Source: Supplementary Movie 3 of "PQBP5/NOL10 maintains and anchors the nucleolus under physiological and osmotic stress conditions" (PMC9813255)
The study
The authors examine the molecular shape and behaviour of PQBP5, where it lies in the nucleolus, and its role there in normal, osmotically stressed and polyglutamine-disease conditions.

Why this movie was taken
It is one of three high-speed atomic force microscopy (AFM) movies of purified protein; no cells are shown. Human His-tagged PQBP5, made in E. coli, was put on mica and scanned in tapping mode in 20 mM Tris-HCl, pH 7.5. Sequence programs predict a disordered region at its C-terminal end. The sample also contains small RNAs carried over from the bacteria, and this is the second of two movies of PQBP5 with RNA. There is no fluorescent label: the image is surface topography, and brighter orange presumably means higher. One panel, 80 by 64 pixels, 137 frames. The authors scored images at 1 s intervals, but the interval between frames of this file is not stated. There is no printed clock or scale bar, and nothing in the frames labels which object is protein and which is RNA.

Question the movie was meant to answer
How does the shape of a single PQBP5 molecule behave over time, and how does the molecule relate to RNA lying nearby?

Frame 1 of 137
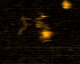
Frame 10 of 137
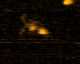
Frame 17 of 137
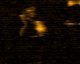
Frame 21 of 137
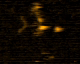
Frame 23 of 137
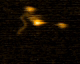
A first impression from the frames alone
The globule travels past the whole RNA while the chain is in contact, then stays almost parked for about 60 frames. Seen, by eye from the sheets: at frame 1 the globule lies level with the RNA's lower end. It is beside the bend by frames 23-28, at the upper tip by frame 33, and nearly one strand length beyond the tip by frame 74, with large sideways jumps (62, 64, 67, 70). From frame 74 to about 131, with no bridge, it stays within roughly a quarter of a strand length. When the chain touches again (132-136), the globule steps toward the RNA. In the free spell near frames 43-47 it is also nearly still. Inference: RNA contact may loosen or pull the body off mica and move it by repeated chain grips, like a tethered crawl. Alternatives: the body happened to reach a stickier patch of mica near frame 74, or the collapsed chain adds anchor points. Counter-evidence: the body is also fairly still during the bridged frames 51-55. The notes treat the shared motion as drift and do not report this change in mobility.

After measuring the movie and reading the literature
Protein passes RNA in bursts; cause untested
In one movie the folded body of a single protein molecule moves past a nearby RNA strand in a few bursts and later quietens, but it is also very still during two stretches of RNA contact, and one molecule cannot show whether contact has any part in the movement.

What decides the cause is missing: there is one mobile molecule, no tail deletion, no varied tip force, and the one RNA-free movie shows no comparable burst (0 of 294 steps above 4 pixels). Everything about mechanism below is inference.

The transit is seen in 1 of 1 molecule. Measured from the RNA's lower end, so that drift cancels, the folded body starts level with that end, sits beside the bend at frames 23-28, reaches the upper tip at 33 and lies most of a strand length beyond it by 74. It moves in bursts: 16 of 136 steps exceed 4 pixels and supply about three quarters of the upward travel; frames 59-72 supply 28% of the path.

The first reader was right that most travel falls in contact. Bridged steps carry 27.7 of 35.8 pixels of upward travel, free steps 0.4, and jumps are 11 of 46 bridged against 4 of 76 free. But contact comes in long runs, and a test that respects this gives p=0.096. Mean steps differ (2.88 against 1.59, p=0.09), medians do not (p=0.54), and the gap disappears without frames 59-73.

The late phase is quieter than shuffled steps would usually give (p=0.015, window chosen afterwards), but not parked: over 72-131 the body ranges 16 pixels sideways, including two free jumps, and later creeps by 14.

Contact is not sufficient for motion. The two stillest stretches, 23-30 and 49-58, are bridged, and in Movie 2 a globule beside RNA makes 1 step above 4 pixels in 350. Nor is it necessary: 4 of 76 free steps are jumps.

My best guess is a folded body weakly held on mica that comes loose and settles again. The body is broken into streaks in the main burst, as expected of motion during scanning. Support for tip pushing is weak: jumps are not one-sided (6 of 16 rightward), and links of step size with dimness or streakiness fade without the burst (p=0.32, 0.14). Chain collapse fits poorly, since the stillest stretches have an extended chain. A sticky patch cannot be told apart.

The nearest paper opened, a review of disordered proteins under this microscope, describes weak attachment of disordered regions and nearly stationary folded domains; tip disturbance is also known. What is left is one folded body that jumps. The source paper scores contact, and in the parts I read does not plot this motion; its Supplementary Figure 16 shows only the RNA. That contact sometimes helps release the body stays possible, at about 12%.

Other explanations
1. RNA contact loosens or pulls the body (tethered crawl): about 15%. For: the jump and travel counts above; jumps at 32-34, 59-70 and 133 lie in or at contact. Against: still for 8-10 frames twice while bridged; 4 of 76 free steps are jumps; no step difference once 59-73 is left out; Movie 2. Distance to RNA falls more when bridged (-0.19 against +0.04 px/frame), but p=0.40. In 58-72 the body ends farther from the RNA (19.4 to 22.3 px).

2. Stickier mica patch after frame 74: about 12%. For: about 50 quieter frames. Against: 14 px creep, so not one fixed site. Not separable from ordinary settling.

3. Collapsed chain adds anchor points: about 8%. For: chain reach 8.7-9.9 px in 80-131 against 13-23 before. Against: stillest bouts have reach 16.7 and 22.9 px; step does not follow reach (Spearman -0.08, p=0.38, autocorrelation not allowed for).

4. Tracking or drift artefact: under 3%. Shared drift cancels and the transit is plain by eye.

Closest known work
Nearest: PMC9776203 (opened, passages read), review of HS-AFM of disordered proteins. Disordered regions attach weakly to mica and move fast; a folded domain serves as anchor, nearly stationary in PQBP-1; tail displacement is symmetric, so no tip effect on the tail. Same: folded body plus tail on mica. What is left as new: the folded body itself jumps, in 1 molecule; the passages report no such jumps beside RNA.

PMC7496922 (opened, passages read): HS-AFM scanning can break strong binding and alter apparent diffusion. Same: tip disturbance as a known cause. Different: streptavidin on DNA origami.

PMC6135609 (opened, passages read): PARP1 monkey-bar transfer. Same: gripping a second site to move. Different: DNA, shown by kinetics and mutants.

PMC13361221 (search result only, not opened): HS-AFM of G3BP1-RNA assembly.

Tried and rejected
Automatic bridge detection missed dim links (e.g. 52-56), so contact was scored by eye from the frames, not blind to motion; the automatic score gave similar step results. I first called jumps unlinked to contact; the counts in a check made that too strong. I first leaned on dim core (nominal p=0.0035) and axis anisotropy as signs of motion under the tip; after allowing for clustering and the one burst they are weak. Template matching for the same RNA in Movies 2 and 3 was inconclusive (0.46 same way, 0.57 rotated). Frame-by-frame RNA-relative steps in Movie 2 (median 1.0 px) are inflated by RNA bending and masking, so raw steps are used. Movies 4-7 are 3D images of nucleoli and cannot test this.

